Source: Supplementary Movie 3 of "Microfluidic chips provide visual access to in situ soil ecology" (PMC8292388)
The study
The authors bury transparent microfluidic chips in soil, or incubate them with soil in the laboratory, and film the natural soil microbes, minerals and water that enter the artificial pore space.

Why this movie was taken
It is part of the general survey of how soil organisms and the pore space affect each other. The chip (silicone, PDMS, bonded to glass; pore space about 7 µm high) was initially air-filled and was buried for 64 days in a deciduous grove in Lund, Sweden (Expt. 1). The fungi are unidentified natural colonisers. Right panel: unstained bright-field microscopy, no fluorescent markers; the paper describes its videos as real-time, but no clock is printed. The field of view differs between the first and last frames, so the view probably moves along the chip. Left panel: a fixed drawing used as a key, with chip material grey (c), water blue (w) and hyphae orange (h). Scale bar 20 µm.

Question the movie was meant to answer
How are the hyphae arranged relative to the channels and walls of the artificial pore space?

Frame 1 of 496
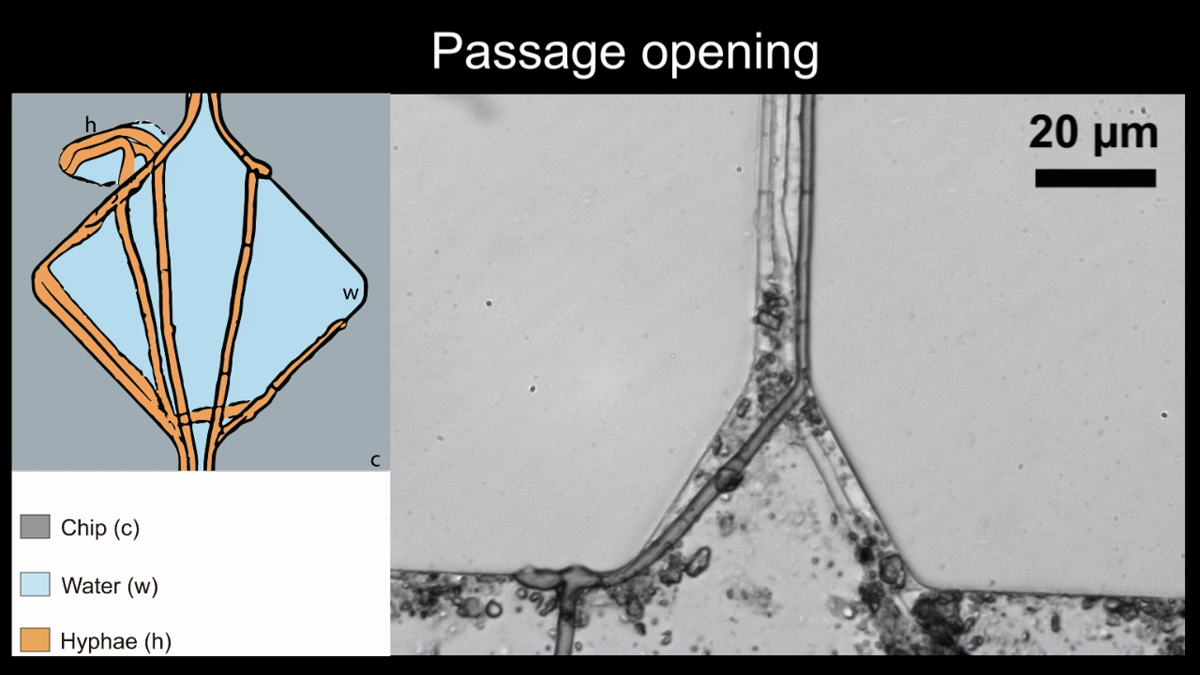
Soil fungi have colonised this pore space as a network of hyphae, walled tubes that in general extend only at their tips, driven by turgor and by vesicles delivering new wall and membrane. Behind the tip, the tube is fixed in place and carries water and nutrients, so its course records where the tip once grew. The test is how tips deal with walls, corners and constrictions: whether they follow them, cross open space or force a way past, as the title and the drawn hypha outside the pore outline hint.

Here a wide space funnels into a channel roughly 10 µm across. One dark, thick-walled hypha, probably melanised, lies against one channel wall, with cross-lines that look like septa. At the funnel it leaves that wall and crosses to the opposite corner, where it becomes irregularly swollen and sends a branch into the wide space. Paler tubes share the channel, and another runs near the other funnel wall; they may be a different species, or older, emptied hyphae. Mineral grains and small aggregates collect in the throat and along the walls. No air–water meniscus is visible, so the initially air-filled pore is probably wet now. Growth direction cannot be read from this frame.

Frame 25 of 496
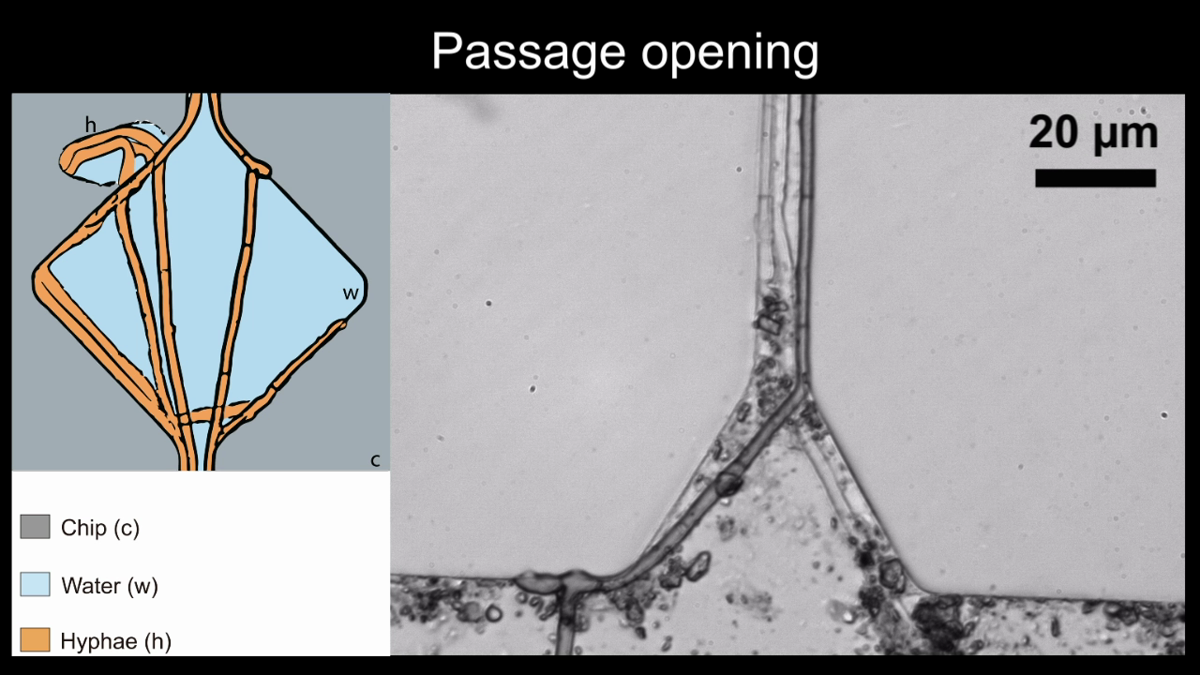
The hyphal network did not visibly change: the dark hypha, its swollen corner, its branch and the paler tubes keep their positions. That is expected if the video runs in real time, because this interval then lasts only about a second, and even fast fungal tips in other systems advance only a fraction of a micrometre in that time. The stillness therefore cannot tell living hyphae from dead ones.

A few small particles in the wide space do move: they rock, turn and shift back and forth by about 0.2–0.3 µm, while neighbours a few micrometres away stay fixed. Irregular jostling of this kind is probably thermal motion, or perhaps that of weakly attached bacteria, and it shows that liquid water fills the pore here. The moving particles do not drift together, so no flow is resolved.

The mineral grains and aggregates in the throat stay put. They are probably wedged between the hyphae and the chip surfaces or stuck to them. If so, the hyphae that share this narrow channel also help to clog it, leaving less open space for water and other organisms.

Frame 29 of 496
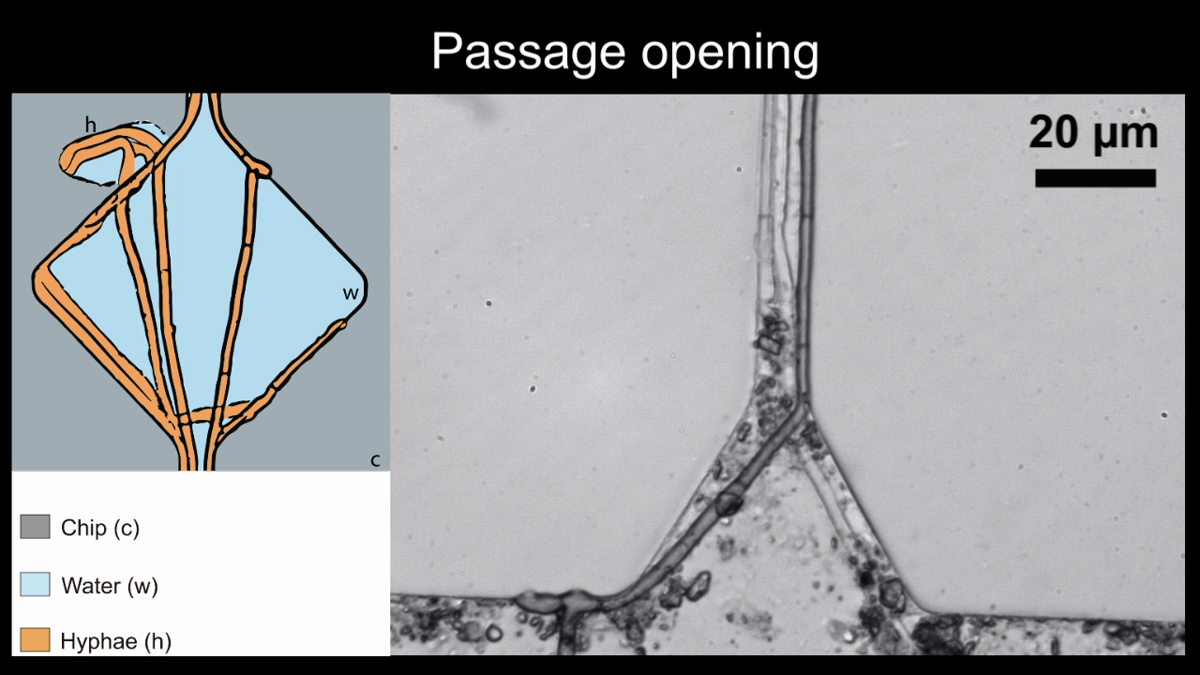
The hyphal network itself did not visibly change. Hyphae, grains and pore walls all shift together by about 3–4 µm while specks in the optics stay put, so the stage is moving along the channel and nothing is flowing or growing. Because the grains keep their places relative to the dark hypha, including the angular one resting on it, they still look wedged or stuck.

The dark hypha's swollen part bears on the question of the movie. Its two lobes bulge slightly past the straight line of the chip wall beside the funnel corner, so the hypha probably indents the soft silicone or wedges into the seam between silicone and glass. In other fungi, a tip blocked by a surface can widen and branch, and turgor can push into soft material; that may explain the swelling and the branch beside it. A slightly uneven wall made before colonisation could look the same.

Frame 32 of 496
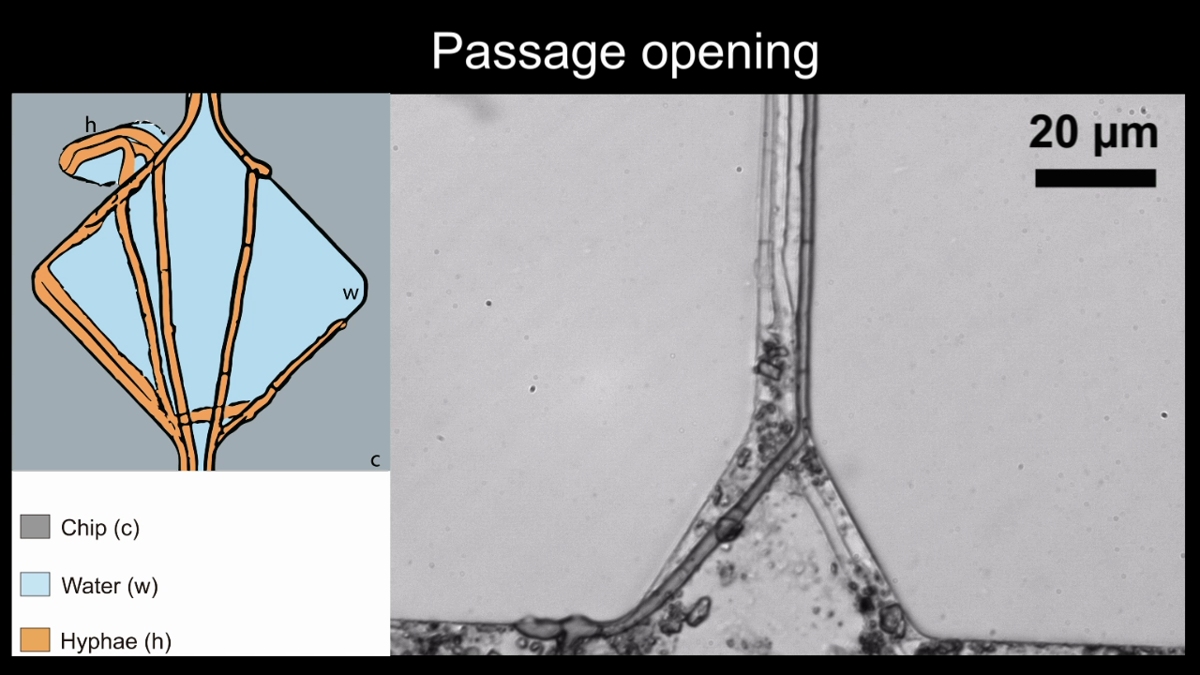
The hyphal network again did not visibly change. The hyphae, grains and pore walls move together by about another 4 µm as the stage travels along the channel, and the grains, including the angular one on the dark hypha, keep their places. Nothing shows growth or water flow.

The stretch of channel now in view adds to the arrangement. The dark hypha stays pressed to one wall while a paler tube hugs the opposite wall, with finer tubes between them, so several hyphae use the same narrow passage lengthwise. Faint cross-lines mark both the dark hypha and the wall-hugging pale tube. If these are septa, both are divided into compartments, as in most ascomycetes and basidiomycetes, where pores let cytoplasm pass and can be plugged after damage. The paleness would then probably reflect a thinner, less pigmented wall or emptied compartments, which bright-field contrast alone cannot separate.

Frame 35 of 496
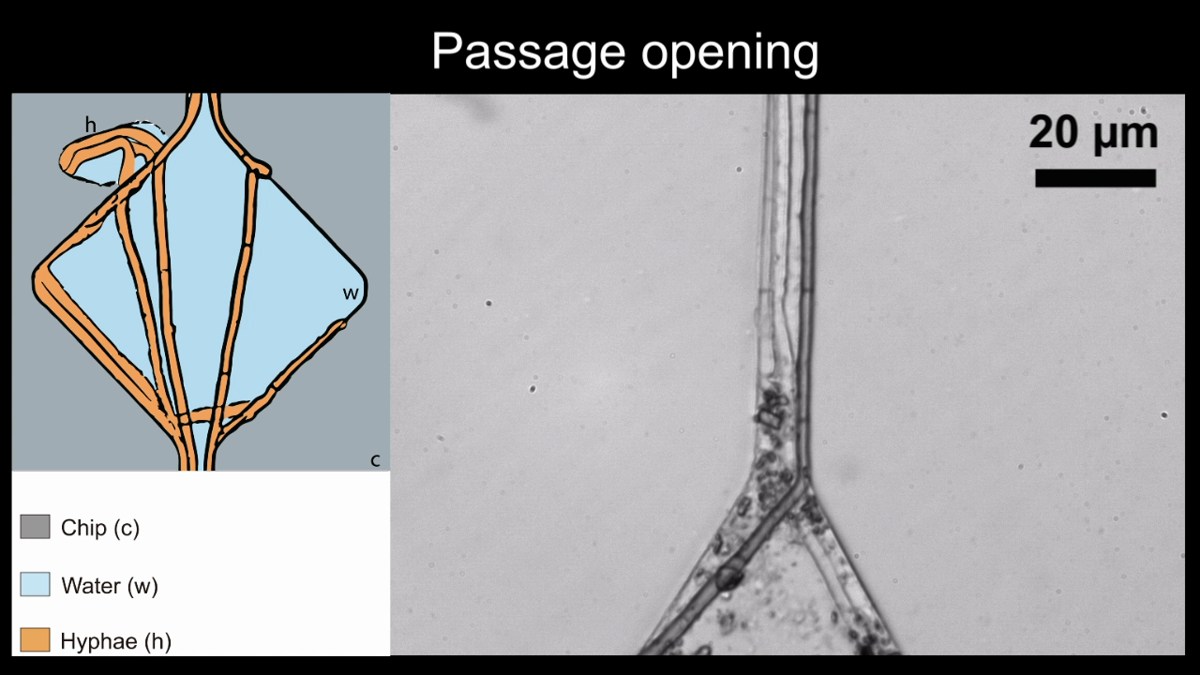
The hyphal network did not visibly grow or rearrange. Hyphae, grains and pore walls move together by about 8 µm while specks in the optics stay put, so the stage is travelling faster along the channel, and the grains still show no water flow.

The cross-lines on the dark hypha travel with it, which strengthens the reading that they are septa. Two in the channel lie about 20 µm apart, and another sits near the attached grain in the funnel. Septa on both sides of the bend suggest that one compartment spans it, so the hypha turned off the wall without needing a cross-wall there.

Just inside the channel, the edge of a finer pale tube converges on the dark hypha. It may be a side branch, a fusion or simply a tube passing above or below it: a 7 µm deep pore leaves room for thin hyphae to overlap, and this view cannot separate these options.

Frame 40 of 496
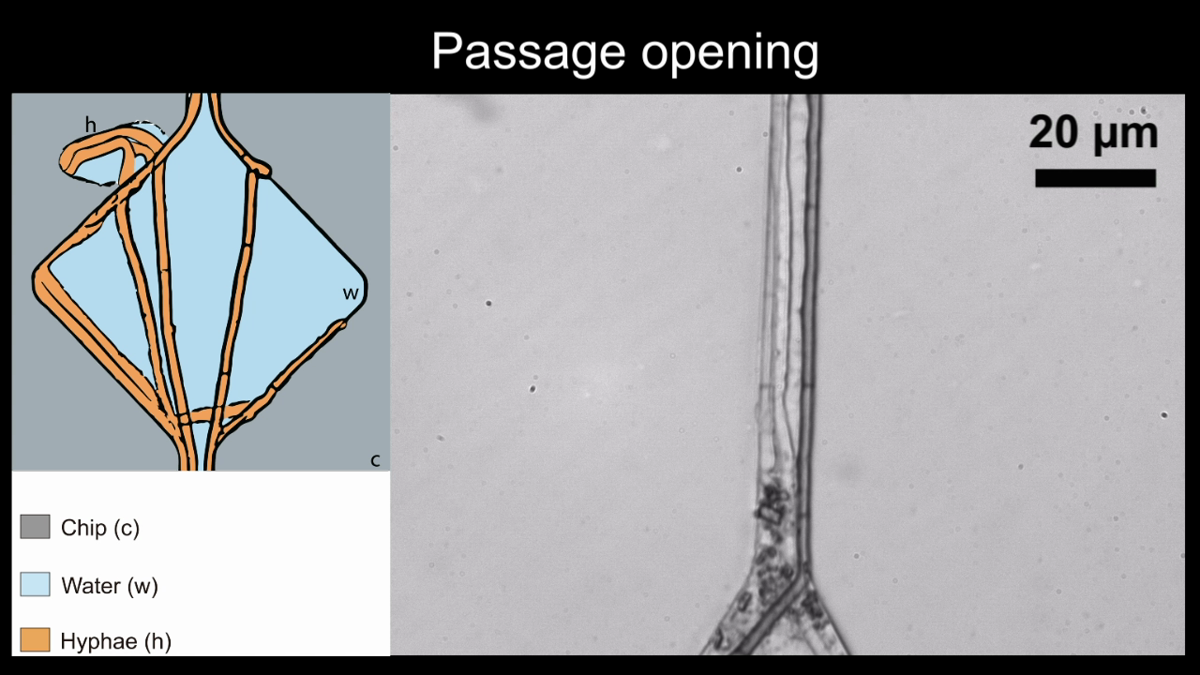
The hyphal network again did not visibly grow or rearrange; the view has travelled about 15 µm further along the channel, and the grains keep their places. The longer stretch in view shows that the grains cluster at the throat and just inside it, while the channel beyond is nearly clear. This fits particles being caught where the pore narrows around the hyphae, although how they arrived was not filmed.

The dark hypha follows its wall for at least 75 µm, and another septum comes into view about 30 µm beyond the last, so its compartments are roughly 20–30 µm long here. The fine pale edge that converges on it runs nearly parallel for about 45 µm of the visible length first, so it probably marks a long neighbouring tube guided by the same channel.

The wall-hugging pale tube seems to end bluntly just before the grains. It may be a tip stopped by the clog, which would mean growth toward the funnel, or an older tube leaving focus.

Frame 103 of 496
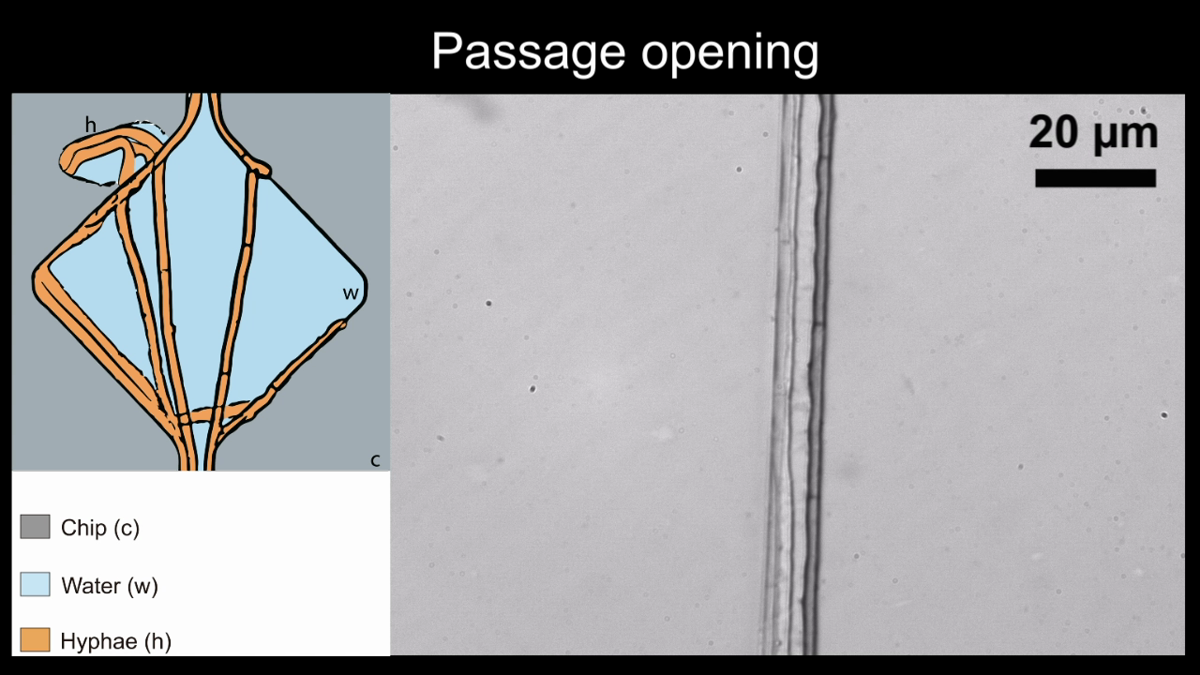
The hyphal network did not visibly grow or rearrange. The view travelled about 48 µm further along the channel, pausing once, while septa and small irregularities on the dark hypha kept their spacing.

This stretch shows how persistently the channel guides its occupants: the dark hypha has now held the same wall for roughly 120 µm from the funnel corner, with no branch crossing the channel here. Its path is slightly wavy, and two septa about 28 µm apart fit the earlier compartment estimate. Paler tubes run lengthwise beside it. A tip in such a narrow space has little room to turn, so the parallel arrangement probably reflects confinement rather than attraction between hyphae.

No grains lie in this part, which strengthens the view that the clog is local to the throat. Faint cross-lines between the fine pale edge and the dark hypha hint that this bright strip is another septate, nearly transparent tube rather than open water, but the contrast is too weak to decide.

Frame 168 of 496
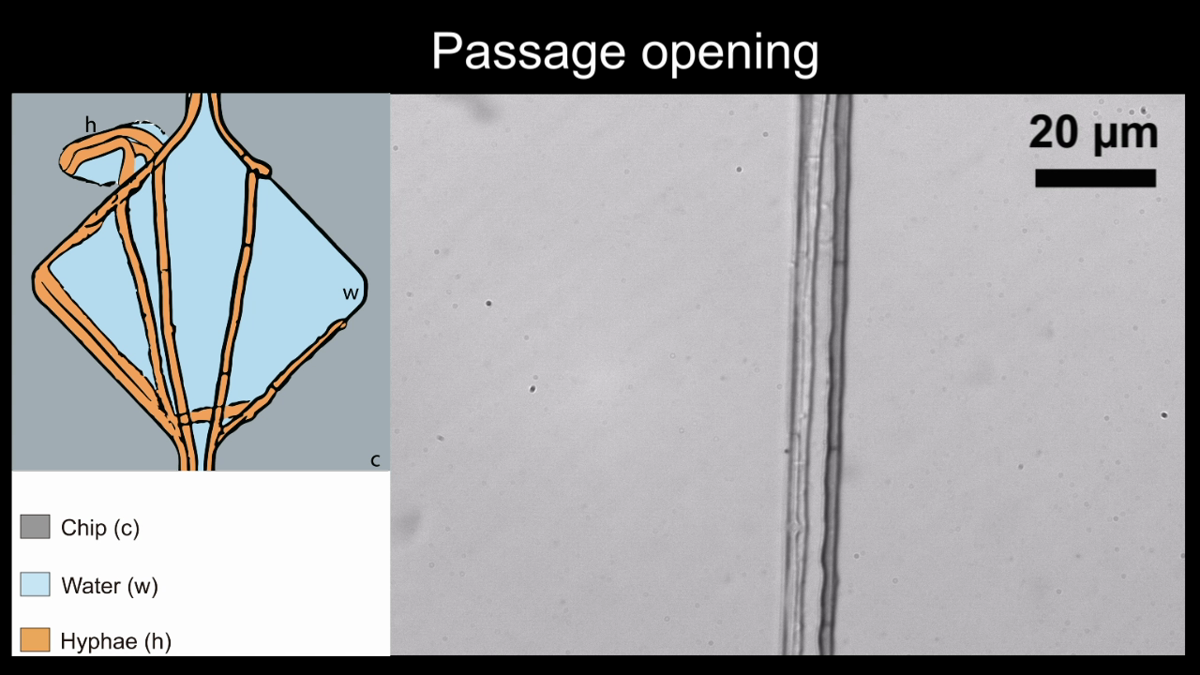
The hyphal network did not visibly grow or rearrange. The stage carried the view about another 75 µm along the channel, fastest midway and nearly stopped at the end. The dark hypha has now kept to the same wall for nearly 200 µm, strengthening the case that the channel itself sets its course. Its septa are about 27–31 µm apart here, so the compartments are fairly regular even where the outline turns wavy.

The paler tubes also carry cross-lines, and one has a small local flare that keeps its place relative to the septa. This is probably a joint in the tube, such as a bulge at a septum, a clamp connection or a short side outgrowth; bright field cannot tell which. Farther along, the pale tubes lie closer to the dark hypha and the bright strip between them narrows, so their shared use of the width varies along the channel.

During the final pause no contents visibly moved inside any hypha, but it is too brief to rule out streaming.

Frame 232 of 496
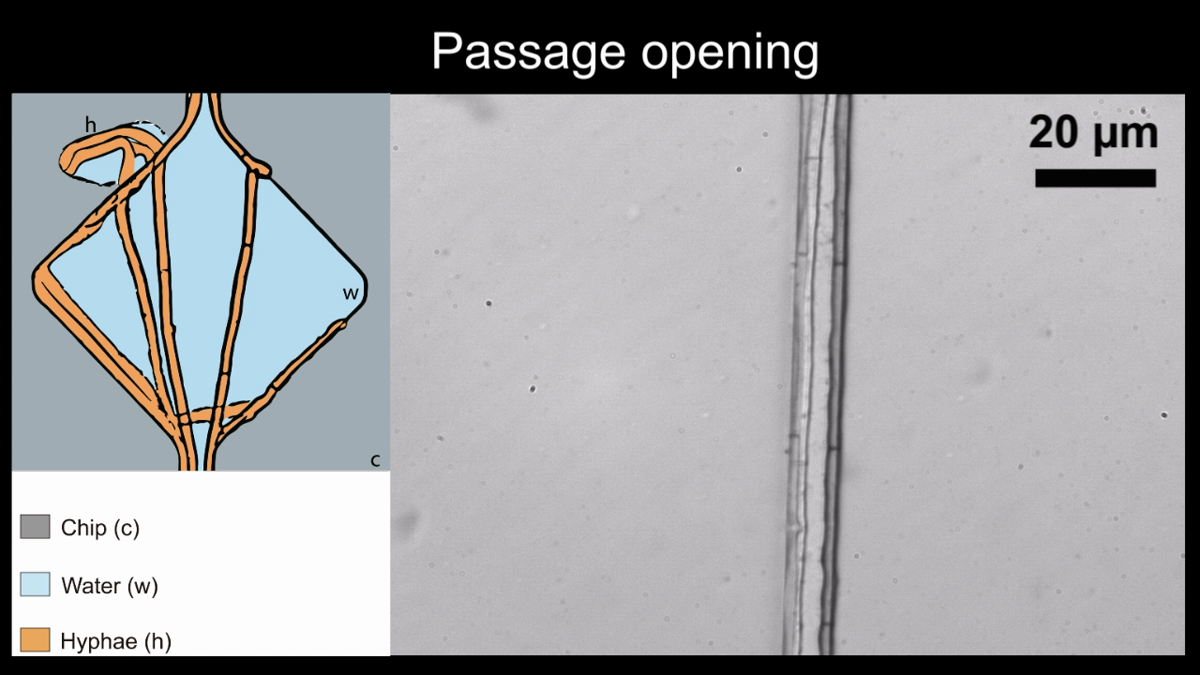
The hyphal network did not visibly grow or rearrange. The view held nearly still while the focus swept through the channel and settled on a plane that shows the cross-walls much more sharply.

The refocus confirms that the dark hypha and the pale wall-hugging tube are both septate. Their septa are about 30 µm apart in each and lie almost level, offset by only 1–2 µm. The similar compartment length makes it more plausible that they belong to the same fungus, although chance alignment of two species is possible.

The dark hypha's interior stays about a quarter darker than the surrounding chip before and after the refocus, and darker still while out of focus, whereas the pale tubes are about as bright as the chip. Refraction at the wall explains its dark edges, but the interior probably absorbs or scatters light, so melanin or dense contents remain likely.

Small dots along the pale tubes keep their places through this longer pause, so no streaming is resolved; they may be wall irregularities or immobile contents.

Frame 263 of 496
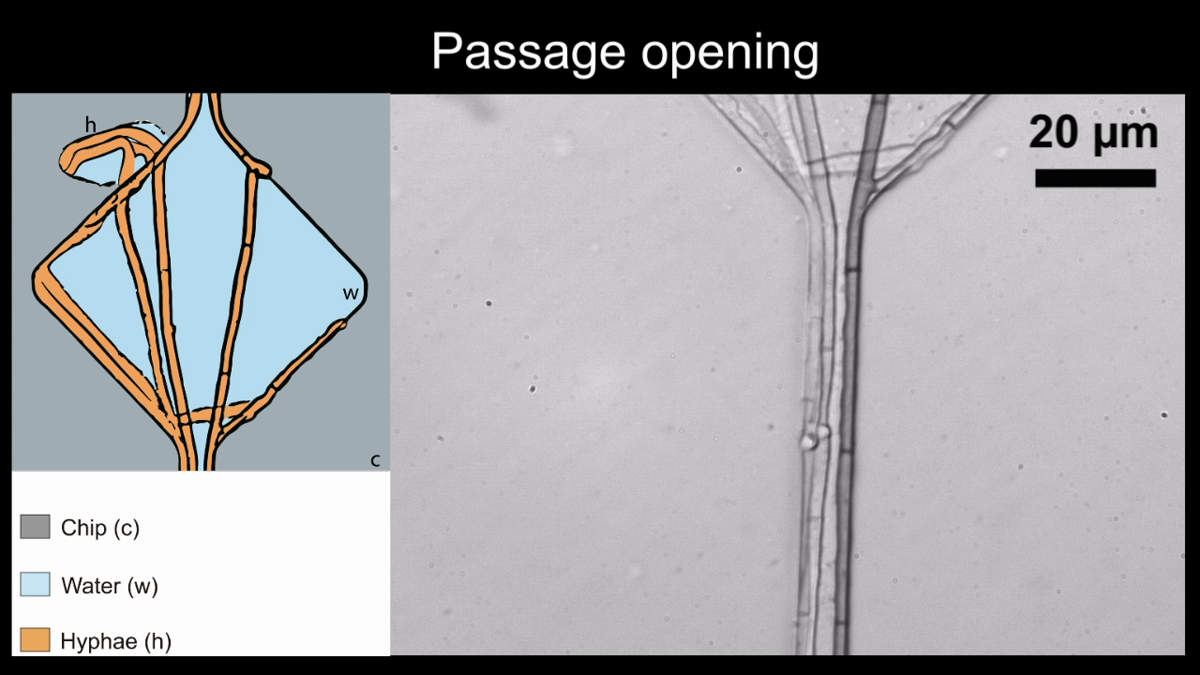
The hyphae did not visibly grow or rearrange, but the view travelled about 60 µm to the channel's far mouth, where the confined bundle fans out. Pale tubes diverge into the wide space, some along its wall and some across it, and a thin tube spans the mouth. The dark hypha leaves its guiding wall and continues fairly straight into the open, while a paler tube, apparently its branch, follows the diverging wall. This contrast supports confinement as the cause of the parallel order: with walls no longer holding them together, tips or branches can take separate courses. The arrangement matches the drawn pore's lower mouth.

The dark hypha still looks grey throughout away from the wall, so pigment or dense contents probably contribute to its darkness.

About 38 µm before the mouth, two refractile bodies, each 2–3 µm wide, stay fixed against the pale tubes. They may be spores, attached cells or hyphal outgrowths.

